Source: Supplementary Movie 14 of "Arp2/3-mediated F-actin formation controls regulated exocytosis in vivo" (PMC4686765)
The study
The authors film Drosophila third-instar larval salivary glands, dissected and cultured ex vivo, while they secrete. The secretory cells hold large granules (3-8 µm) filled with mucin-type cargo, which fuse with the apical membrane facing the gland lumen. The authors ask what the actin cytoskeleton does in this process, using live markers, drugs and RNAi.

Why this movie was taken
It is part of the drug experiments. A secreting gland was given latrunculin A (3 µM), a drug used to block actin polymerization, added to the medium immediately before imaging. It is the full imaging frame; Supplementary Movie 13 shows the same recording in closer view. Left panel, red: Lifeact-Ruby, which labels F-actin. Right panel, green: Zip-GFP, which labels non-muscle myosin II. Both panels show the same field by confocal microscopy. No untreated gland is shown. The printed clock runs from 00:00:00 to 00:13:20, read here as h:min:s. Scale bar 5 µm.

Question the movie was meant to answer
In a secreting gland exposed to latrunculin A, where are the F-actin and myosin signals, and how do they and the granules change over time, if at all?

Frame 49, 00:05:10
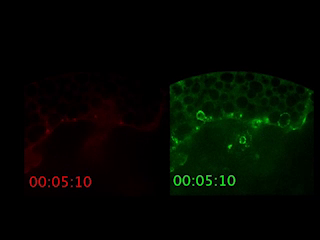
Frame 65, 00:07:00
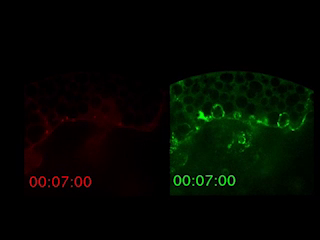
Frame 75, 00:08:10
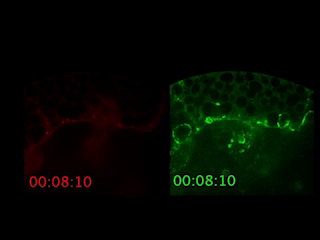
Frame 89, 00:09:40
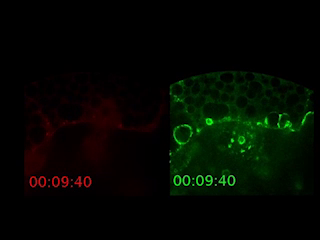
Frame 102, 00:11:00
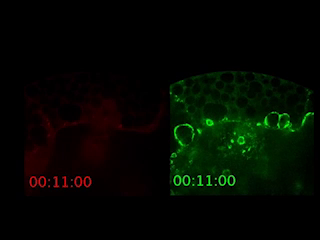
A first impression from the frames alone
Three granules appear to become one after the middle one's myosin side walls open. Seen: both Zip walls facing uncoated neighbours open between about 00:07:20 and 00:07:40, leaving a basal cap and an apical streak. The intervening haze darkens and the outline becomes one wide oval by about 00:09:00, also excluded from Lifeact. Inference: compound fusion draws in granules that had no coat of their own, so a filament-supported coat may normally act as a barrier to granule-granule fusion. The opening at both flanks, but not at the basal and apical poles, is notable.

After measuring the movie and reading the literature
Myosin shell opens as neighbouring secretory granules merge
In a fly salivary gland given an actin-blocking drug, the myosin shell of one granule gives way on the sides touching two bare neighbours, and the three then appear to round up into one large granule, an event seen once here and in similar form twice in one gland given a second actin-blocking drug.

When a fly salivary gland secretes, each large mucin granule fuses with the apical membrane and is wrapped in actin, then myosin, which help squeeze out cargo. With polymerization blocked, myosin rings still form. The question was whether one ringed granule and two bare neighbours become one when its side walls open.

What cannot be tested comes first. There is no membrane marker, content-mixing test or z-stack, so fusion is inferred and the cause of the opening is unknown.

The observation holds for the one trio described. The ring assembled from about 5:50 on the clock. The left wall fell from 77 to 54 to 40 and the right from 82 to 43, in consecutive new images. A basal cap persisted and had nearly gone by about 8:50. The middle compartment brightened briefly, stayed hazier than its neighbours for over a minute, and matched them by about 9:10. The outline went from lobed to oval to rounder. Tissue moved 0.2 pixel or less and a reference granule kept its size. The merged volume is near that of all three granules, but the middle one was sized by eye and the merged body kept growing.

Two similar events occur in one cytochalasin D recording, giving 3 events in 2 recordings. In the first, the wall facing a bare granule parts at about 5:30 and the interface peak falls from 111 to 50 to 17. In the second, the coat on one side is already gone at 10:50 while the neighbour is separate, and they are joined at 11:05. A ring returned in both cytochalasin events and not, within nearly six minutes, in latrunculin. A cargo marker shows granules coalescing in latrunculin. The single untreated granule seen did not merge, which is too few for a control.

Some results speak against a simple gate. Another full-size ring in this movie keeps its coat without a merger seen, and in cytochalasin coat thins or fades elsewhere without a merger. I made no systematic count.

The general result belongs to the paper, which reports compound fusion in both drugs and proposes linear actin as the barrier. Later work finds compound fusion after loss of membrane-bending proteins. The remaining detail, a myosin wall lost at the contact, is printed without comment in the cytochalasin stills.

The barrier inference is only partly supported. One event hints that coat loss comes first, but myosin swept aside by fusion is not excluded. This is a known kind of event with one extra detail.

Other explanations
1) Fusion comes first and sweeps the myosin aside with the lost membrane: not excluded, about 40% as the causal order. 2) The shell is lost or tears first and the bare membrane then fuses: about 60%; in the second cytochalasin event the coat on the lower-left side is already gone at 10:50 with the neighbour still separate, and joined at 11:05 (by eye, sparse images). Against it as a sufficient cause: coat is also thin or missing on other sides at 10:20-10:50, and fades at 16:40-18:20, without a merger seen there. 3) A single large granule moves into the plane: about 6%; no stage drift and partitions traceable, but local z motion is untested. 4) The middle granule empties and the two neighbours then join or swell: about 12%; merged volume is nearly twice L+R, but drug-treated granules swell. 5) Codec or duplicate frames: about 1%; the change lasts over many independent images and both channels.

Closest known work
Nearest: PMC4686765 (source, opened): same drug and gland, compound fusion and a barrier role for actin; what is left is only the behaviour of the myosin shell at the contact. PMC10501449 (opened at passages on compound exocytosis): in fly glands, vesicles fuse to an already fused vesicle after SNX1, SNX6, Centaurin beta 1A or Syndapin knockdown, rare in wild type; same kind of merger, with no myosin shell opening in the passages read. Not opened, titles or abstract openings only: PMC10038153, PMC7348895, PMC4359923. The search is therefore too thin to claim that nobody has described it.

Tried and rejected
A first crop missed the event. Threshold outlines leaked into a granule above at frames 64-74 for the right granule and at 95, 105 and 115-123 for the merged body; discarded. Stage drift, duplicated frames and reference bleaching do not explain the event. Not run, and not possible now because calls ran out: a full count of coated granules with and without merger, a frame-by-frame order test in the second cytochalasin event, and reading PMC10038153 and PMC7348895. Order in the first cytochalasin event is not clear: the interface peak falls 111 to 50 to 17 with a residual peak while the lobes join. My earlier statement that opening is selective for contacts is withdrawn, since coat is also lost elsewhere.

